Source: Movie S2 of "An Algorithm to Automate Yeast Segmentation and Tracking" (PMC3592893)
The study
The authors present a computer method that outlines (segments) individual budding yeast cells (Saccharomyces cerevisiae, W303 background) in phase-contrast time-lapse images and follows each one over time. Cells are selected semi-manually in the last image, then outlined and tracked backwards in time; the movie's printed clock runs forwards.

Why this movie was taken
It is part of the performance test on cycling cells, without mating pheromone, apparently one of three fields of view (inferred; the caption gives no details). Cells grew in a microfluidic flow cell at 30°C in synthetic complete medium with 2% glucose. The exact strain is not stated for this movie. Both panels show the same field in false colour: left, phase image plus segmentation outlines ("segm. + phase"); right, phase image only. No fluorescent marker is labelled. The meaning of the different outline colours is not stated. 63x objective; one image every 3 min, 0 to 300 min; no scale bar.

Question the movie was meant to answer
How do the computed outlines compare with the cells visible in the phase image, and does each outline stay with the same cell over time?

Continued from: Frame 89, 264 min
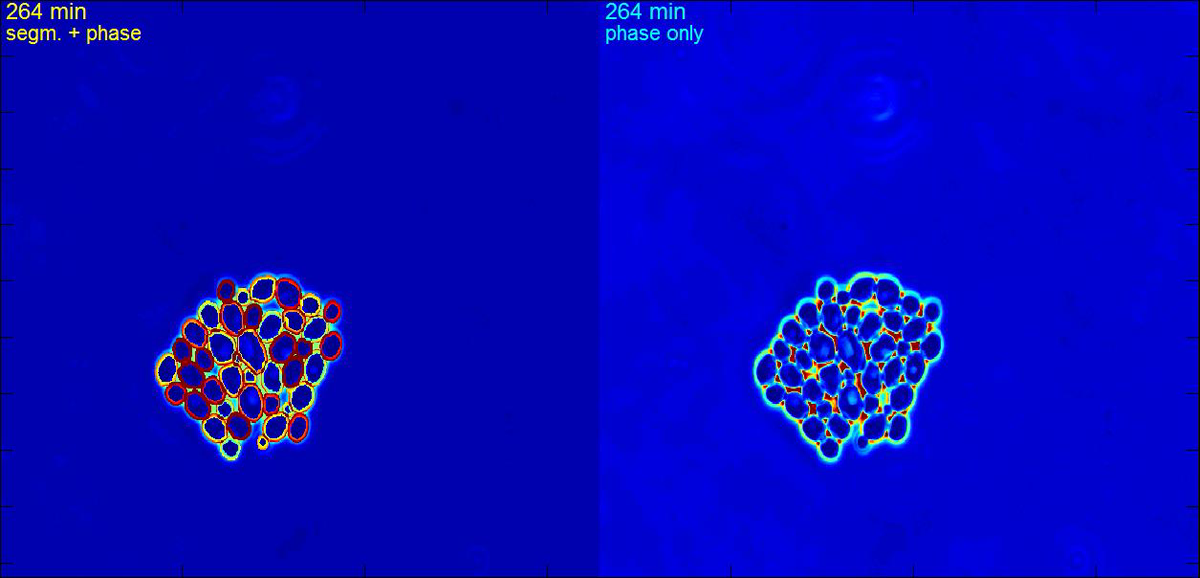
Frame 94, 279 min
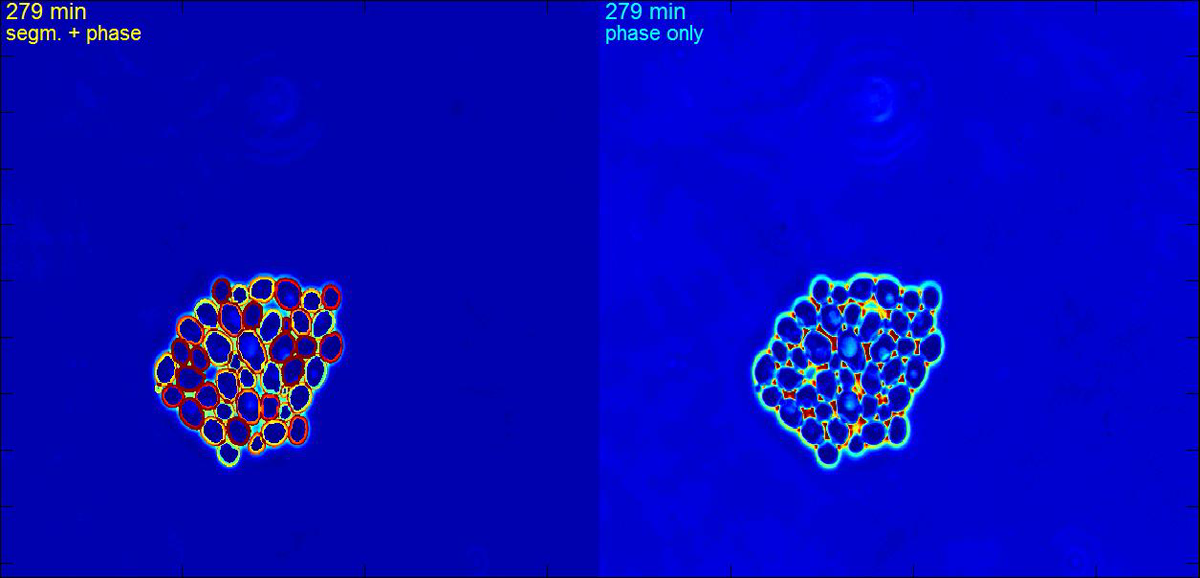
The colony is still sending scattered cells through Start, and about three new small bodies bring it from roughly forty-two to about forty-five. By 270 minutes, a narrow body lies against the upper edge of the large right-hand cell, and by about 273 a second small body is outlined in the lower-right crowd and a speck in the outer cleft below the left-most cell. The body along the central cell's lower flank enlarges. If the left-most cell made the bud seen below it about an hour earlier, a second so soon would be fast, so one of the two probably has another mother.

Polarised secretion keeps enlarging the notch bud and the bottom right-hand bud, which now bridges toward its neighbour. The upper right flank bud swings outward and up between about 267 and 273 minutes, probably levered by crowding.

Pale bodies in the central and lower-central cells become rounder and sharper, consistent with compact vacuoles, though focus may contribute.

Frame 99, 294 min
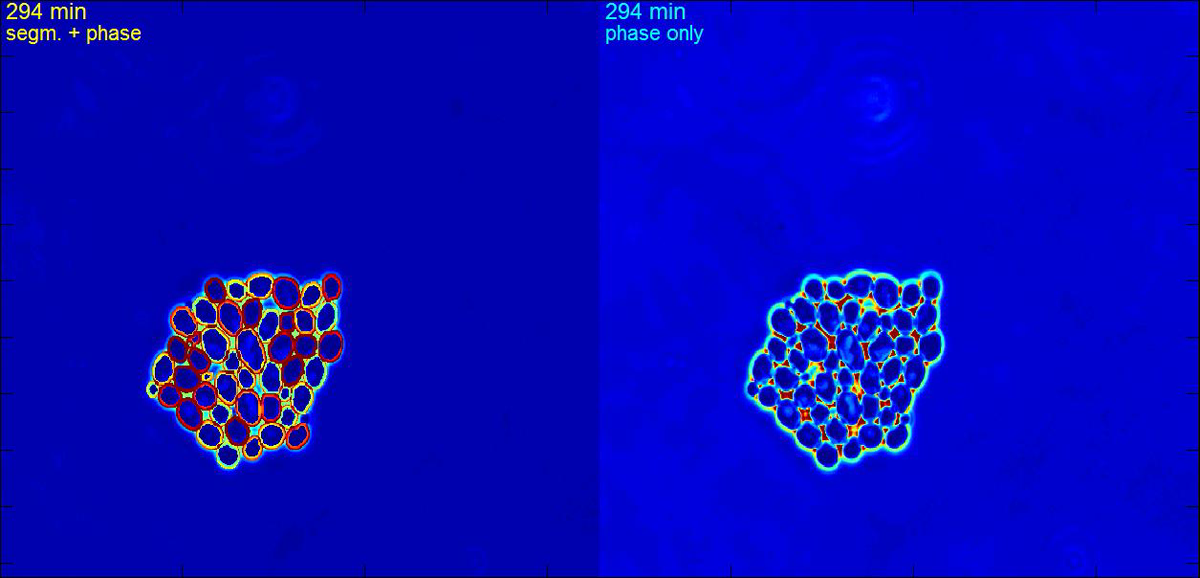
The colony is mostly filling out existing buds while a few cells continue through Start, taking the outlined bodies from about forty-five to roughly forty-seven. The speck below the left-most cell becomes a distinct small sphere by 294 minutes, as expected if secretion is still directed to its surface. Small new bodies are outlined among the left-flank cells. A round bud grows in the outer cleft above the bottom right-hand cell from about 288 minutes and a small body shows in an upper-left notch, neither yet outlined. Their mothers remain uncertain. The colony's edge spreads slightly, and the upper right flank body moves farther outward, probably pushed by growth within the pack.

The central cell's compact pale body, probably its vacuole, becomes elongated and patchy by about 285 minutes, while the lower-central cell's stays round until 288, then breaks up and lengthens by 291 to 294. This staggered timing favours cell-specific vacuole remodelling or movement over a field-wide focus shift, at least here. It could be vacuole fission or stretching during inheritance, but no transfer into a bud is visible.

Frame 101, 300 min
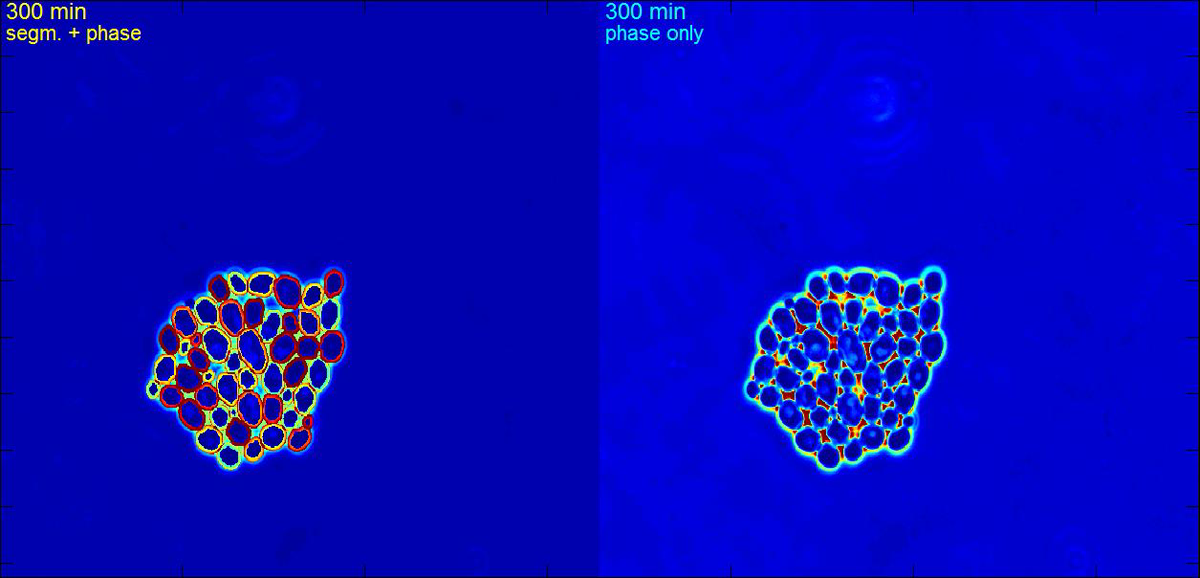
The colony ends the movie still proliferating, with three more small bodies outlined and no sign of synchrony or arrest. One appears on the left flank by 297 minutes. By 300, a speck is outlined above the lowest central cells, and the bud seen from 288 in the cleft above the bottom right-hand cell at last has its own outline. If that outer cell, itself a bud at about 180 minutes, is the mother, it budded a little under two hours after it appeared, plausible for a daughter. The upper-left notch body persists without an outline, so its bud status remains uncertain.

The top row moves outward over a widening gap, probably driven by growth beneath. Pale patches now show in several cells together, so focus may again contribute to apparent vacuole changes.

About fifty bodies have come from four, some 3.6 doublings averaging 80 to 85 minutes. That overstates growth, because the founders had no visible buds and many final bodies are attached buds. The colony's area rises about eightfold, roughly three doublings of about 100 minutes, which still fits unarrested growth in glucose.

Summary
Each budding yeast cell grows through G1, commits at Start, then polarises secretion through Cdc42 and actin to build a bud. After mitosis and cytokinesis, the daughter must usually grow before budding. Here four founders became eight bodies by 39 minutes; the smallest grew by about a third before budding last. The long central cell probably budded again, from its other end, by about 57 to 60 minutes. Between 84 and 90 minutes two mother–bud pairs came apart, their necks giving way about 70 minutes after bud emergence. A second wave at 87 to 99 minutes brought the count to thirteen, and later buds, one clearly from a first-wave daughter, made sixteen by 141. Waves then blurred into scattered budding: about thirty bodies at 216 minutes, forty-two at 264 and fifty at 300. That is some 3.6 doublings of bodies, but only about three doublings of colony area, roughly 100 minutes each, without sign of arrest. Growth within the pack pushed cells outward and turned them, leaving one compact colony. Nuclei and septa were not resolved and many necks were hidden, so divisions and most parentage are inferred.

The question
Partly. The outlines match most cells in the phase image, including small buds and packed cells at 216, 264 and 300 minutes. They are weakest at tight contacts and small sizes: the central cell's outline is kinked at 0 minutes, an inner left-flank body is outlined by 210 before it is distinct in phase, the bud above the bottom right-hand cell is plain from 288 but outlined only at 300, and a small upper-left body is never outlined. Identity looks stable for easily followed cells: the central cell, its left and lower neighbours, the right-hand founder and the top cell keep similar outline colours from their first appearance to 300 minutes. That suggests continuous tracks, but colour meaning is unstated and colours repeat. No independent tracking or lineage is shown, so error rates cannot be judged.

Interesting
First, the small left-hand founder buds from its outer edge at 30 to 33 minutes and from its opposite, upper side at about 120, and the central cell may do the same at 12 and 57 minutes. Haploids normally bud next to the previous site and diploids can use either pole (PMC5697893); the axial choice needs Bud4 (PMC9175976), which W303 reportedly lacks in working form. Confidence is moderate for the small founder and lower for the central cell, whose interval is short. Two buds at opposite ends of the contact in the lower-left pair show that the pattern is not uniform. Labelled septins, bud-scar staining and *BUD4* repair would test it.

Second, the top cell's left neighbour swings outward abruptly between 249 and 252 minutes. Growth pressure may have been released by septum separation or slipping contact. The movement is clear; its cause is a guess. Faster imaging with a neck marker, or comparison with *cts1* mutants that separate poorly, could distinguish these.

Third, the pale bodies, probably vacuoles, change cell by cell: the central cell's fragments after 126 minutes while the lowest cell's stays compact, and the two change at 285 and 291 to 294. The left neighbour's stretches to its new bud's neck from about 126 minutes, when inheritance into small buds is expected (PMC8627559). Confidence is moderate that this is not focus alone, and low that it is inheritance. A vacuole membrane dye, focal stacks and a *vac17* mutant would test it.

